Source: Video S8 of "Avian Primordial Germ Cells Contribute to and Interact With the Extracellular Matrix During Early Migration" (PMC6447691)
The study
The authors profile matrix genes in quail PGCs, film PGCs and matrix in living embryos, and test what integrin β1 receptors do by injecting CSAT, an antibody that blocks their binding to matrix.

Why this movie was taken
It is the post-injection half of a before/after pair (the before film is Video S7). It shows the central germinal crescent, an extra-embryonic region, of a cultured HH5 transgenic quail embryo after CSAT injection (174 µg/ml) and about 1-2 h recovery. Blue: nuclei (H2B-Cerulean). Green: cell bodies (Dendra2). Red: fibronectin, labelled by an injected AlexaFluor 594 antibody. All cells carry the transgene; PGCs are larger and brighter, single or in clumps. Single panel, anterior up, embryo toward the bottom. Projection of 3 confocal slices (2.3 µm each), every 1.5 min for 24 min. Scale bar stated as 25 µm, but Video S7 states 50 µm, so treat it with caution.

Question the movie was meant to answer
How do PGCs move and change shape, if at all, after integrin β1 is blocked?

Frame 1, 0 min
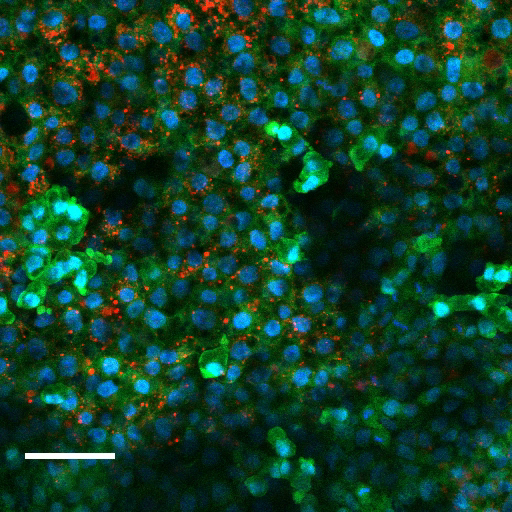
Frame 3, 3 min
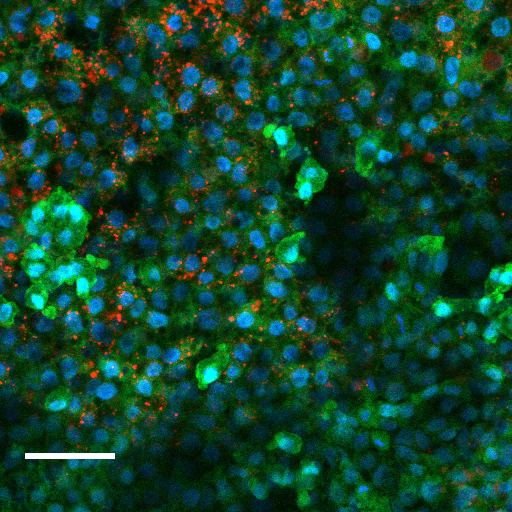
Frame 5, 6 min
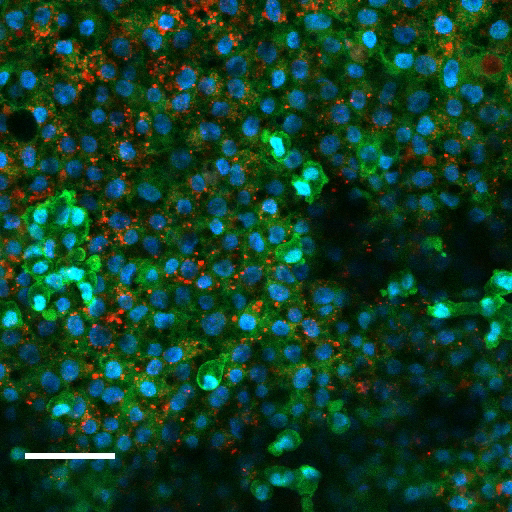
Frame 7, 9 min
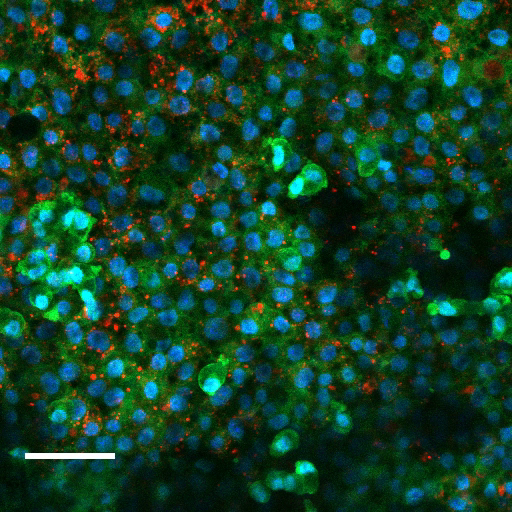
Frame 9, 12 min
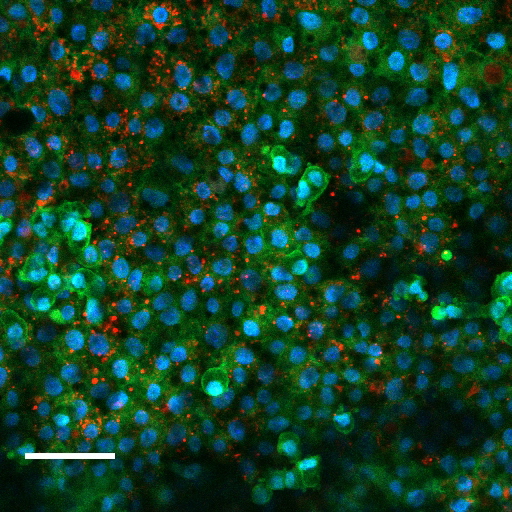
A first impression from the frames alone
Fibronectin puncta slide past some somatic nuclei by about as much as the lone PGC does, so that PGC may be carried with a matrix layer rather than crawling. Seen: a large fibronectin punctum beside a bright somatic nucleus can be followed through most frames. It moves steadily toward the embryo and leaves that nucleus behind. By eye, its total shift, and that of the larger aggregate near the cluster, is close to the lone PGC's shift, with little sideways difference. Some dimmer, larger nuclei near the aggregate move by a similar amount. Inference: two levels of tissue may slide past each other, with fibronectin and the lone PGC riding on the faster one. This weakens my earlier reading that the lone PGC moved by itself, because I compared it only with nearby nuclei. Established: in avian embryos, matrix and tissue can move together as a composite. The upper single PGC shifts by more than this and remains better evidence for its own movement.

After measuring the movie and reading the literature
Lone germ cell not carried by nearby matrix
Some fibronectin specks slide past a neighbouring cell by about as much as one distant germ cell moves, but all nine trackable specks near that germ cell move differently from it, so the labelled matrix beside it did not carry it.

The first reader saw fibronectin specks sliding past somatic nuclei by about as much as the lone germ cell moved, and suggested the cell might be carried on a matrix layer. The sliding is real at one place; the carriage reading does not hold for this cell. Two limits come first: depth cannot be recovered from a three-slice projection, and no measurement here shows what drives the cell.

The described punctum is clear in all 17 frames. It moves about 25 pixels toward the embryo and 3 sideways, while the bright nucleus beside it moves about 6 and 20. The lone germ cell's nucleus moves 31 and 1. The numbers look alike, but the two lie about 120 pixels apart, and the tissue between them moves another way.

The useful comparison is with specks next to the germ cell. Nine can be tracked within 60 pixels, and the cell moves relative to all nine at more than 1 pixel per frame, on average 2. Only about 1% of 137 somatic nuclei differ that much from their own nearby specks. One speck that began at the cell's edge was left about 30 pixels away. Correlation in a ring around the cell, without object tracking, agrees: matrix and nuclei drift right, the cell moves down. It keeps a trailing process.

Is there a general sliding of matrix past cells in this film? No excess was found: puncta depart from local nuclear flow by 0.46 pixels per frame, nuclei from each other by 0.57. Nuclei inside the fast stream move with the puncta. Uneven flow in the plane explains most of it. Sliding between levels remains possible, and film S6, without CSAT, does show an excess (1.17 against 0.61), though not checked by hand.

Evidence against widening the result: three other bright cells in S8 reach only the 88th to 94th percentile. In S7 and S1 the isolated germ cells do move relative to most nearby specks (10 of 12 and 39 of 42), but no more than ordinary cells do there, at the 68th and 70th percentiles. So the clear case is one cell.

The source paper already describes tissue and fibronectin flowing together, with germ cells moving around fibrils and against the flow, and judges from inspection that CSAT leaves motility unchanged (Figs 10, 12 and S4). What remains is a small measurement: one germ cell travels past adjacent fibronectin after CSAT injection. Self-propulsion is likely but untested.

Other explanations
1. PGC carried with a fibronectin-bearing layer (first reader). For: similar net shift of distant puncta and two stream nuclei. Against: 9 of 9 nearby puncta move differently. About 8%; needs a second layer that is unlabelled near the PGC.
2. Two tissue levels sliding past each other, apart from the PGC. For: punctum and bright nucleus 20 px apart diverge; nuclei overlap in projection at frames 10-17; S6, and modestly S4, show puncta departing from nuclei more than nuclei from each other; the paper reports tissue-layer separation after CSAT. Against: in S8 there is no excess, and no dim/bright difference. About 35% that it contributes to the big punctum's divergence; in-plane shear and rearrangement about 60%.
3. Puncta inside cells (taken-up antibody), so they report cells and not matrix. For: some ring single nuclei, near (90,425). Not testable here; about 40% for a share of puncta. It would weaken any matrix statement, including mine.
4. PGC pushed or rolled by neighbours. Local nuclei do not move its way, but deeper cells are not seen; about 25%.
5. Stage or focus drift. A common drift cannot give opposed local velocities; under 5%.

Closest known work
PMC6447691 (source; passages and three figures opened) is nearest: same system, states that tissue and matrix flow together and PGCs move within or against the flow. Left as new: only the tracked comparison for one PGC in S8. PMC3365023 (passages opened): calls the avian embryo a dynamic composite of cells and ECM and cites Zamir et al. 2006 for displacement being both cell-autonomous and convective; studies fibronectin texture, not PGCs. Zamir's papers were not found in the searches nor opened: leads only. PMC8260996 (abstract seen in a check, not opened): low-adhesion, bleb-driven zebrafish PGC migration; other species, no fibronectin tracking.

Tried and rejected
Whole-field drift. Splitting nuclei by brightness as a stand-in for depth: no difference. Automated PGC counts across movies admitted non-PGC nuclei and link errors, so are not used; for the record they gave median motion relative to puncta of 0.99 (35 bright) v 0.74 (somatic) in S8, 0.73 v 1.16 in S6 and 0.98 v 1.04 in S4, i.e. no excess in S6 or S4. My earlier use of S7 and S1 as support was withdrawn after comparison with somatic nuclei. Seeds for the upper single PGC, the right clump and the bottom clump gave no track of 8 frames, so the claim that the upper PGC moves more was not tested. Checks failed or returned nothing. Grid correlation is limited to 0.3-0.5 px/frame by whole-pixel peaks. One nearby punctum track, starting at (182,419), may be a mislink. PGC body outlines are noisy (269-710 px area).

